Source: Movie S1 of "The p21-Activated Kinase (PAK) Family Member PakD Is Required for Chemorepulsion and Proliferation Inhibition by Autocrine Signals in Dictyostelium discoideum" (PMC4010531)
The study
The authors compare wild-type amoebae, cells lacking PakD, and cells lacking PakD that carry a PakD-GFP transgene. They test whether PakD has a role in proliferation, cell movement and the actin cytoskeleton, and in the responses to AprA and CfaD, two proteins the cells secrete.

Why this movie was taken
It is part of the description of where PakD is found in the cell. Live vegetative (growing, not starved) pakD– cells expressing PakD fused at its C-terminus to GFP, from the act15 promoter, were grown overnight as a colony in a glass chamber slide in FM medium. They were filmed on a confocal microscope with a 100× objective. Single panel, one grey channel; brighter means more PakD-GFP signal. There is no separate marker for the cell outline, nucleus or any other structure. 18 frames over 5 min, so roughly 17 s apart if evenly spaced; no clock or scale bar in the frames.

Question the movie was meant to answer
Where is PakD-GFP in a live, moving cell, and does its distribution change as the cell moves?

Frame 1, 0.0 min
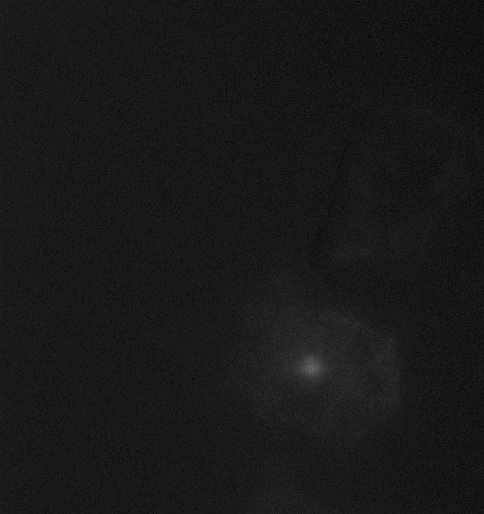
This is a growing *Dictyostelium* amoeba, which crawls by assembling actin to extend its front while myosin-driven contraction pulls in its rear. PAK family kinases commonly act downstream of the small GTPases Rac and Cdc42, so where they sit can hint at where signals reach actin or myosin; for PakD itself, control by Rac has not been tested (PMC8305917). In other work on *Dictyostelium*, PAKa is found at the rear and PAKb at the leading edge (PMC8305917). The cells also secrete AprA and CfaD, which slow proliferation as density rises, and AprA repels cells, so a PAK could link those signals to movement. The movie asks where PakD resides and whether it redistributes as the cell crawls.

At the start, PakD-GFP is concentrated in one compact, soft-edged spot inside the cell, with a much weaker haze through the cytoplasm. The spot's identity is open: centrosome, nucleus, a vesicle or a protein cluster cannot be told apart without a second marker, and act15-driven expression could also promote clustering. The cell margin carries only a faint signal, slightly clearer along one flank with a few dim specks just inside it, too weak to call cortical enrichment. A neighbour is barely detectable, probably expressing less PakD-GFP or lying out of focus. One frame cannot yet show which end is the front.

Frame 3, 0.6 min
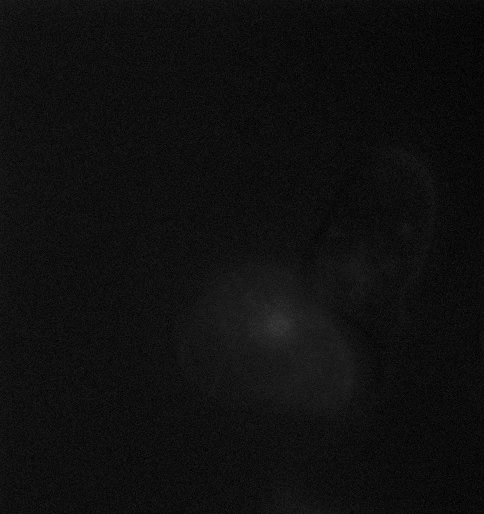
The amoeba has started to crawl, and the flank whose margin was slightly clearer now looks like the rear: that edge has drawn inward while the opposite side has spread away from it. The PakD-GFP spot travels with the cell body, moving little at first and then further, and stays inside the cell instead of reaching the advancing edge. It tightened and brightened midway, then became a dim, broad glow. Movement through the focal plane explains this more simply than PakD gathering and dispersing within seconds.

At its sharpest, the spot's width at half brightness is only about a twelfth of the cell's, which argues against PakD filling the nucleus and suits a centrosome-sized body or a protein cluster. Faint specks appeared briefly near the retreating edge, too weak to interpret.

The neighbour shows a thin rim along the edge away from the first cell, which is also pulling in, and a few interior specks. The rim could be cortical PakD at a rear, but its opposite edge looks darker than the medium, so edge optics may contribute; specks in a growing cell could equally be autofluorescent endosomes. Whether this cell expresses PakD-GFP is therefore uncertain.

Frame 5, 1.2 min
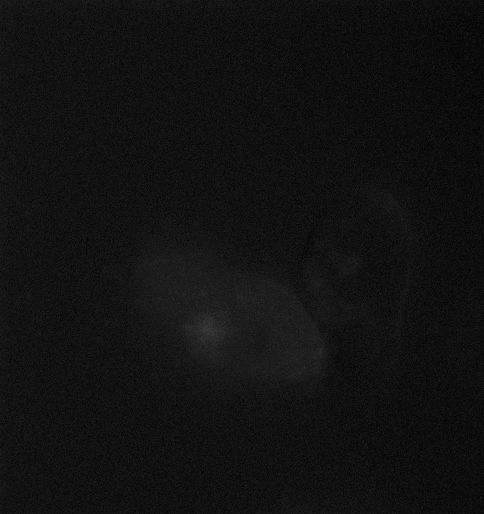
The amoeba extends a broad lobe at its front and draws its rear in behind, probably through actin assembly ahead and myosin contraction behind. The PakD-GFP spot faded at 0.9 min, then reappeared farther forward, beside the base of the new lobe. It advanced about twice as far as the rear edge, from just behind the cell's middle to ahead of it, so it is not simply carried at a fixed position in the cell.

A single body leaving and re-entering the focal plane still fits best, although dispersal and reassembly elsewhere cannot be excluded. The spot now looks irregular, with a short point toward the nearby margin, which could reflect a cluster or surface-associated structure as well as a centrosome. The lobe's edge shows no clear enrichment.

Faint specks at the trailing edge are visible at both 0.9 and 1.2 min, making a small rear pool more plausible. The neighbour keeps its rim as that edge moves inward, but also its dark opposite edge and several interior specks, so its rim remains weak evidence for rear cortical PakD.

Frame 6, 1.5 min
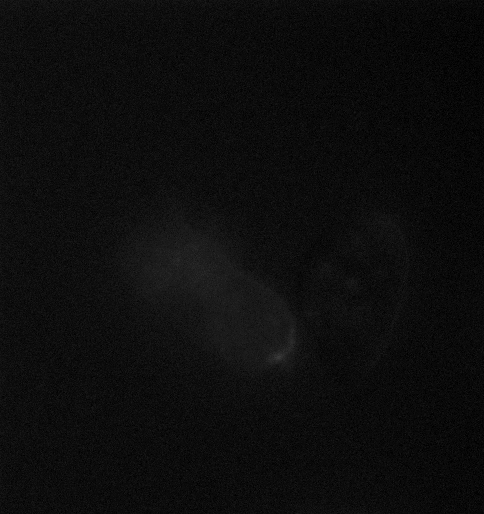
The amoeba now concentrates PakD at its contracting rear. PakD-GFP forms a thin crescent along the trailing cortex, ending in a brighter patch, where there were only faint specks at 1.2 min. This edge moves inward as the front advances and the cell narrows, so PakD is enriched where myosin II usually pulls in the rear. In other work, PakD moves to both pseudopods and the rear of cells in cAMP gradients (PMC8305917). It might regulate contraction there, as PAKa is thought to, or simply collect as the membrane and cortex fold and compress. The front shows no matching rim.

The sharp interior spot is gone, but a broad glow fills the frontal lobe beside which it lay, about half again as bright above background as the cell body. This may be the same body far out of focus, although a thicker lobe would look similar. Redistribution to the rear is less likely: a single body would have had to travel about a third of the cell's length backward within one frame interval. The crescent shows that PakD is not confined to one compact body, and strengthens the case for a rear cortical pool. The neighbour keeps its faint rim as that edge draws in.

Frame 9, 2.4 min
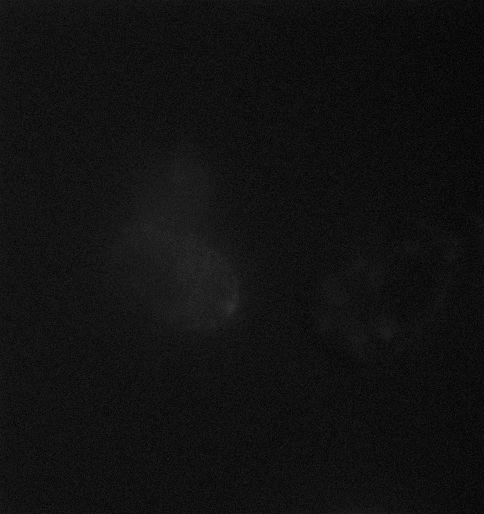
The amoeba turns by sending out a new lobe to one side while its rear keeps retracting, and PakD stays with that rear. Between 1.5 and 2.1 min the old front advances little as the rear catches up, shortening the cell; the side lobe then extends quickly in the last interval, probably by local actin assembly. The rear crescent breaks into two patches, then shrinks to one small patch that keeps its place on the inward-moving cortex and dims by 2.4 min. Its persistence over four frames favours a real rear pool over passing defocus, though membrane folding there remains possible. The lobe shows only cytoplasmic haze.

The interior spot has not returned, so a long stay out of focus or redistribution both remain open.

The neighbour's rim fades at 2.1 min as that side stops retracting and spreads outward, but a thin line is visible along the same flank again at 2.4 min. The rim therefore does not track retraction reliably. Its interior holds several specks, perhaps vesicles, which may not be PakD.

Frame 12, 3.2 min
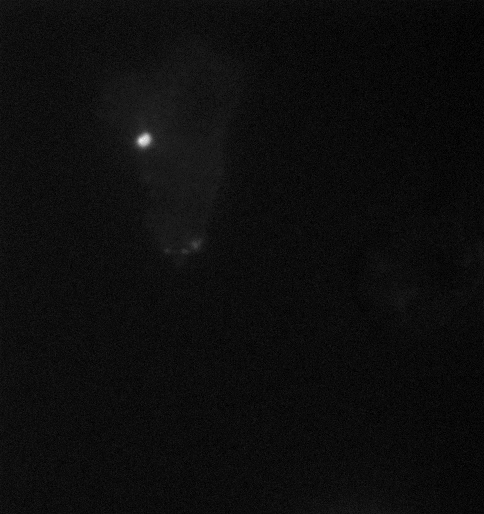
The amoeba has committed to its turn. The side lobe has become the new front and the old flank a tapering rear, and PakD occupies both the contracting rear and a compact interior body. The front leads, stretching the cell while the rear hardly moves until 2.9 min; the rear then comes forward quickly, as expected if myosin contraction follows actin-driven extension.

The PakD-GFP spot returns at 2.6 min in the rear half of the cell and sharpens and brightens as it moves forward to just ahead of the middle. By 3.2 min it sits at the side margin, behind one of two frontal lobes. Because it returns while the rear pool persists, refocusing seems likelier than wholesale transfer to the rear. Its marginal position fits a cluster or vesicle at least as well as a centrosome.

The rear patch resolves into a row of beads, with faint cytoplasm trailing just behind, so vesicles or folded membrane are possible as well as cortical clusters. The spreading front shows no enrichment. The neighbour draws in the side facing this cell without a clear rim, while a thin line persists along its other flank as it extends away, further weakening any link between its rim and retraction.

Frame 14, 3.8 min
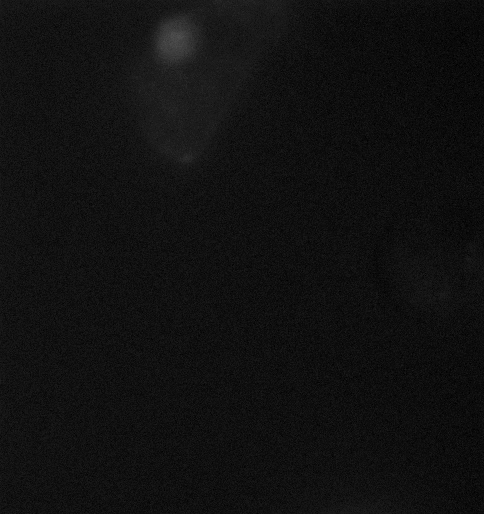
The amoeba pulls its tail forward and keeps crawling, with PakD still marking the rear tip. The rear retracts fastest by 3.5 min, then slows, consistent with a burst of myosin-driven contraction after the front's extension. The faint cytoplasm behind the beads is gone, probably drawn into the cell. The beads weaken, and by 3.8 min one small patch remains at the tapered tip. They may have merged or dispersed as the cortex contracted, but the general blur makes their loss uncertain.

The bright PakD body moves forward mostly after the tail's fastest advance. The rear first closes on it, then the gap reopens, so the body moves partly independently of the rear. Its spread into a wide, dim disc fits defocus of the same compact body better than PakD filling the nucleus. The front has left the field, so frontal PakD can no longer be judged.

The neighbour draws in further on the side facing this cell, still without a convincing rim.

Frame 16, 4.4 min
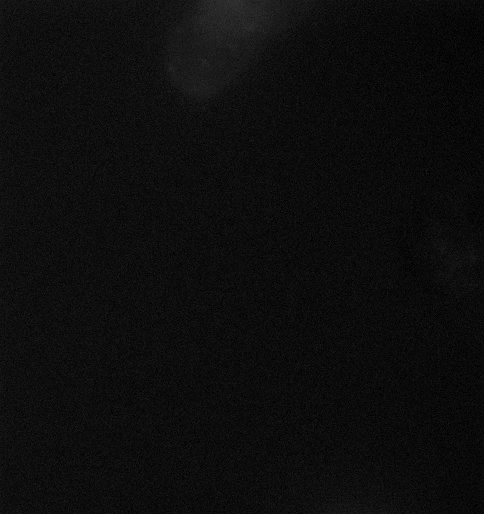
The amoeba keeps drawing its rear forward, more slowly in the second half of this interval, but the PakD patch no longer marks the tip. It is gone by 4.1 min as the tip rounds up, while retraction continues. A visible PakD cluster is therefore not needed at every moment of retraction, although a thin cortical pool could be out of focus. By 4.4 min, faint specks appear along one flank and inside the cell, perhaps vesicles or small clusters; nothing shows that they came from the tip patch.

The bright PakD body moves diagonally by 4.1 min, about as far forward as sideways, and stays nearer the same side margin, though less tightly against it. This small inward shift does not help to choose between a cluster, a vesicle and a centrosome. The body is now more than three times as wide as at its sharpest, yet its summed signal has not fallen, which favours defocus over dispersal. By 4.4 min it is a broad glow partly beyond the field, so dispersal after that cannot be excluded.

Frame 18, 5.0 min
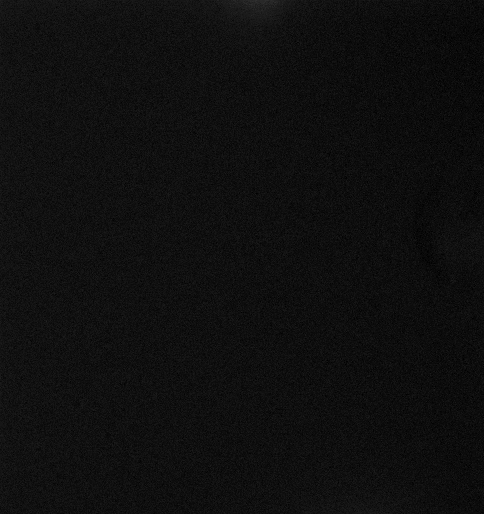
The amoeba pulls its rear forward faster as it leaves the field, and a small PakD-GFP patch again lies close to the contracting end. At 4.7 min it sits at the narrowing rear tip, which had none at 4.4 min. The tip then advances further in the last interval than in the one before, probably through another bout of myosin contraction. PakD may have gathered again at the rear, but a faint speck already lay inside the cell ahead of the tip at 4.4 min, close to where the patch now is, so the retracting rear may simply have caught up with it. By 5.0 min only a blurred tip remains, so the patch's loss then says nothing about release.

The neighbour, mostly out of the field, shows specks at 4.7 min much like those it has carried throughout. They add no clear evidence for a second rear pool, and they are lost at 5.0 min as focus appears to shift.

Across the movie, PakD occupies a compact, mobile interior body and, intermittently, the rear, with no visible enrichment at fronts while they remained in view. Neither the body's identity nor PakD's role in contraction is settled.

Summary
A growing *Dictyostelium* amoeba crawls by probable actin-driven extension at its front and myosin contraction at its rear; neither was labelled. PakD-GFP occupies a weak cytoplasmic pool, a compact interior body and an intermittent rear pool. At 0.0 min the interior body dominates. By 1.2 min the cell has extended a broad lobe, and the body lies beside the lobe's base. At 1.5 min the sharp body is lost, leaving a broad glow in the lobe, while PakD forms a crescent on the retracting rear cortex, shrinking to a patch by 2.4 min. Meanwhile the cell turns: a side lobe becomes the new front and the old flank the tapering rear. The body reappears at 2.6 min and is bright by 3.2 min, when the rear carries beads. By 3.8 min one small patch marks the rear tip; it is absent at 4.1 and 4.4 min, and a patch lies at the tip again at 4.7 min. By 5.0 min the cell has almost left the field.

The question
The movie answers partly. PakD-GFP lies mainly in a compact interior body (0.0, 1.2, 3.2 and 3.8 min) and sometimes at the retracting rear (1.5, 2.4, 3.8 and perhaps 4.7 min), with no visible enrichment at advancing fronts while they remained in view. Its distribution changes: the body moves within the cell, and the rear pool shifts between crescent, beads and patch. Focus changes prevent us from telling redistribution from movement out of plane, especially at 1.5–2.4 min. Without markers, the body's identity is unknown. Essentially one cell is informative, and localization alone does not show that PakD controls contraction.

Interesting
1. The interior body shifts relative to the rear and sides, from the rear half of the cell at 2.6 min to just ahead of the middle at 3.2 min. It could be a centrosome, vesicle or overexpressed cluster. The motion is fairly certain; identity is not. Its broad disc at 3.8 and 4.1 min keeps at least the summed signal of the sharp spot at 3.2 min, as defocus would; added nuclear signal remains possible. Z-stacks with tubulin, nuclear and membrane markers, plus endogenous-level tagging, would test this.

2. The rear patch disappears by 4.1 min while retraction continues. A patch is at the tip again at 4.7 min, though the rear may simply have reached a speck already inside the cell. PakD might act in bouts, or collect where membrane folds. Confidence is moderate for the loss and low for a return, because focus varies. Co-imaging myosin II and a membrane dye, with kinase-dead PakD and photobleaching, could separate these.

3. The much dimmer neighbour has several interior specks through most of the movie and a thin rim on one edge, opposite an edge darker than the medium, instead of one dominant body. The specks could be PakD vesicles or autofluorescent endosomes, and the rim could be partly optical, so whether it expresses PakD-GFP is uncertain. Untransformed *pakD*– cells filmed alike, and many cells of differing expression, would show whether the single body depends on expression level.

